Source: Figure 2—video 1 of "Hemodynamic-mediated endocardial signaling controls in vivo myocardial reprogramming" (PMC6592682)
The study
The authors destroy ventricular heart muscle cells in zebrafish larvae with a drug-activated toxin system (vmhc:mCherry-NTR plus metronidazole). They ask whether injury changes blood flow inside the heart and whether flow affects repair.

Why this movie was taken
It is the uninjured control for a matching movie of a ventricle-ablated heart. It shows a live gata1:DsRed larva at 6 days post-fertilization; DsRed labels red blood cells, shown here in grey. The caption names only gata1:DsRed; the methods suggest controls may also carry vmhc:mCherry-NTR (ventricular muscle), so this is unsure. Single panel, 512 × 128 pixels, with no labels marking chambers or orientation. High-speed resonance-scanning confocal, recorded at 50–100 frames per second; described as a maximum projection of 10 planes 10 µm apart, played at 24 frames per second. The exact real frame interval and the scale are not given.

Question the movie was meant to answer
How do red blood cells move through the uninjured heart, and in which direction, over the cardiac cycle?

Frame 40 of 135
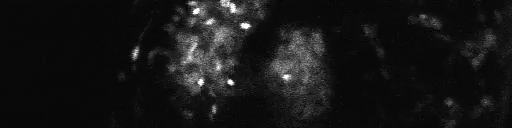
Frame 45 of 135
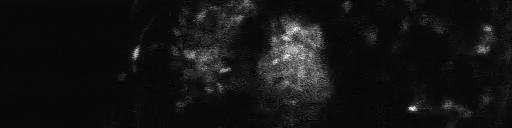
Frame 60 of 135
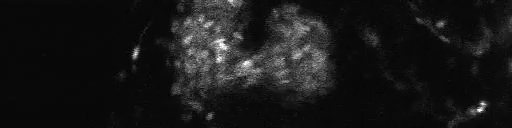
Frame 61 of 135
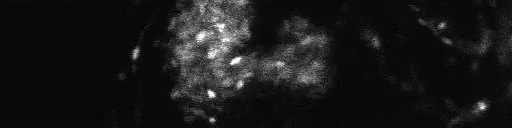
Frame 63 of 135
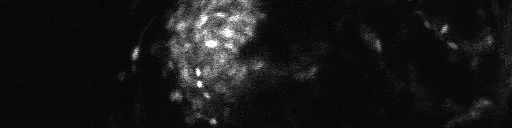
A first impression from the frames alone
The ventricular blood turns slightly the opposite way after each atrial contraction. Seen: as inflow fades, outer-wall red cells edge toward the apex while cells on the canal-facing wall edge toward the outflow end. The pool turns by only a few degrees, and this recurs at about frames 31-33, 66-67, 97-100 and 131-133. Earlier inflow tends to curve the other way, from the canal past the apex and up the outer wall, though that path rests on uncertain cell matching. Inference: the jet's own current carrying on would keep its direction, so blood recoiling, or the wall twisting as pressure builds before ejection, fits better. Wall twist would be a notable mechanical feature in a larval ventricle.

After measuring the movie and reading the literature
Filled fish ventricle swings its tip before pumping
In one young zebrafish heart, in all four beats filmed, the blood in the filled ventricle turns by about 3–5 degrees just before pumping while blood cells near the ventricle's tip swing toward the atrial side and back; this looks more like the chamber tip moving than like swirling blood or a wringing wall, but the wall itself was not visible.

Two limits come first. The heart wall is not labelled, so any statement about the wall is inference. And a single rigid turn does not describe the motion: only 3 of 18 cells tracked near the apex moved as the core's turn predicts.

A larval fish ventricle is filled by its atrium and then ejects. Between the two there is a pause of a few frames. The first reader saw the blood turn slightly backwards in it and suggested recoil or wall twist.

The turn is real. With repeated frames removed and the method tested on known rotations, all 10 pause steps in four beats of this heart are counter-clockwise, 3.6-4.8° per beat, several times their error in most steps. A still vessel cell beside the heart excludes drift. One pause in the authors' single-plane control movie, possibly the same heart, agrees in 3 of 3 steps. Outer-side cells do move toward the apex. Canal-side cells do not consistently move toward the outflow until ejection starts. The interior of the pool turns clockwise in 9 of 9 late-filling steps, so the reversal is supported, but the inflow is a fan rather than the described loop.

What moves? In 18 apical tracks over four beats, 16 went apexward, 15 toward the atrial side, and 16 came back. In the first pause step 14 of 18 moved more than the core predicts, and none clearly less. Away from the centre, turning rate varies little with radius, and the outline turns too. This favours the tip of the chamber swinging and carrying the blood, at about even odds. Against it, the centre is irregular (4 of 8 values), many apical cells reverse while the core still turns, half of the motion is shear, and pocket cells may be pushed by fluid.

"Twist" is not shown: torsion is about the long axis, which here lies in the picture. The cause is untested. Contraction, elastic return and lopsided early ejection all remain. The ablated heart does not settle it: clockwise in 4 of 4 push steps, then counter-clockwise in only 2 of 4.

The paper does not report this in its text or in the flow figures and supplements opened. The nearest work describes rotating wall-velocity vectors in larval zebrafish. What is left as new is small: a timed pre-ejection turn with an apical swing, in one heart. Imaging labelled muscle and blood in single planes would settle it.

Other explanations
Tests needed but not possible here: a wall marker, single planes with known timing, and contraction blocked with atrial beat intact.

1. Blood recoil or vortex reversal inside a still chamber, about 0.2. For: filling is clockwise, the pause CCW; the centre is irregular; motion contains shear; pocket cells could be carried by blood. Against: apical cells exceed the core first in 14 of 18 tracks; similar turning rate from 20 px outwards and outline turning.

2. Asymmetric start of ejection, about 0.15 as main cause and a likely contributor. For: the turn continues into early ejection (−1.92 at 68-70, −1.25 at 133-135) and its second half has the ejection shear. Against: the turn starts while ventricular signal is flat, and outer and apical cells move away from the outflow.

3. True torsion (the reader's wall twist), about 0.1. Torsion is opposite base and apex rotation about the long axis. Here the long axis lies in the image and the measured turn is about the viewing axis, so it is not torsion itself. A 3D twist seen in projection cannot be excluded.

4. Persisting inflow current, <0.05: opposite sign in the interior, 9 of 9 filling against 10 of 10 pause steps.

5. Drift, repeated frames or matching bias as sole cause, <0.02. Mixing of planes in a maximum projection is unlikely, since the authors' single-plane movie shows the turn.

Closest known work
Nearest: PMC8284633 (opened). 3-5 dpf zebrafish, wall and blood velocities together. Same: myocardial velocity vectors in each segment "rotated clockwise or counterclockwise during a cardiac cycle", and relaxation spreads rotationally toward the atrium. Differs: rotation of velocity vectors, not of the filled chamber. Left as new: a small, timed turn of the blood pool in the pre-ejection pause at 6 dpf, with the apical zone swinging out first and returning.

PMC2929230 (opened by keyword): human left ventricle turns as a whole at the start of systole. Differs: about the long axis, adult human.

PMC6463151 (opened by keyword): simulated flow in trabeculated zebrafish ventricles; pulsed flow can give large intracardial vortices. No measured chamber turn. It keeps the fluid rival alive.

PMC3790852 (opened by keyword): only coordinate rotation. PMC10283270 and PMC5679653 (keyword search inside): no match.

PMC11172686 (abstract only): apical rocking in human dyssynchrony.

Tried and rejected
My first submission called this near-solid-body rocking. The wider apical tracking rejects that: 3 of 18 agree with the core's rigid turn, and the two rotation halves are unequal. An earlier "3 of 4 lodged cells lead" rested on 2 beats and perhaps a repeated cell; it is replaced by 14 of 18 in four beats. "Mostly CCW return" in the ablated heart was too strong: 2 of 4 steps are CCW, the other 2 near zero. An outer-wall band that missed the ventricle was redone. A zero threshold missed near-identical repeats. Edge positions by row were too noisy. Whole-pool rotation in mid-ejection is too noisy to use.

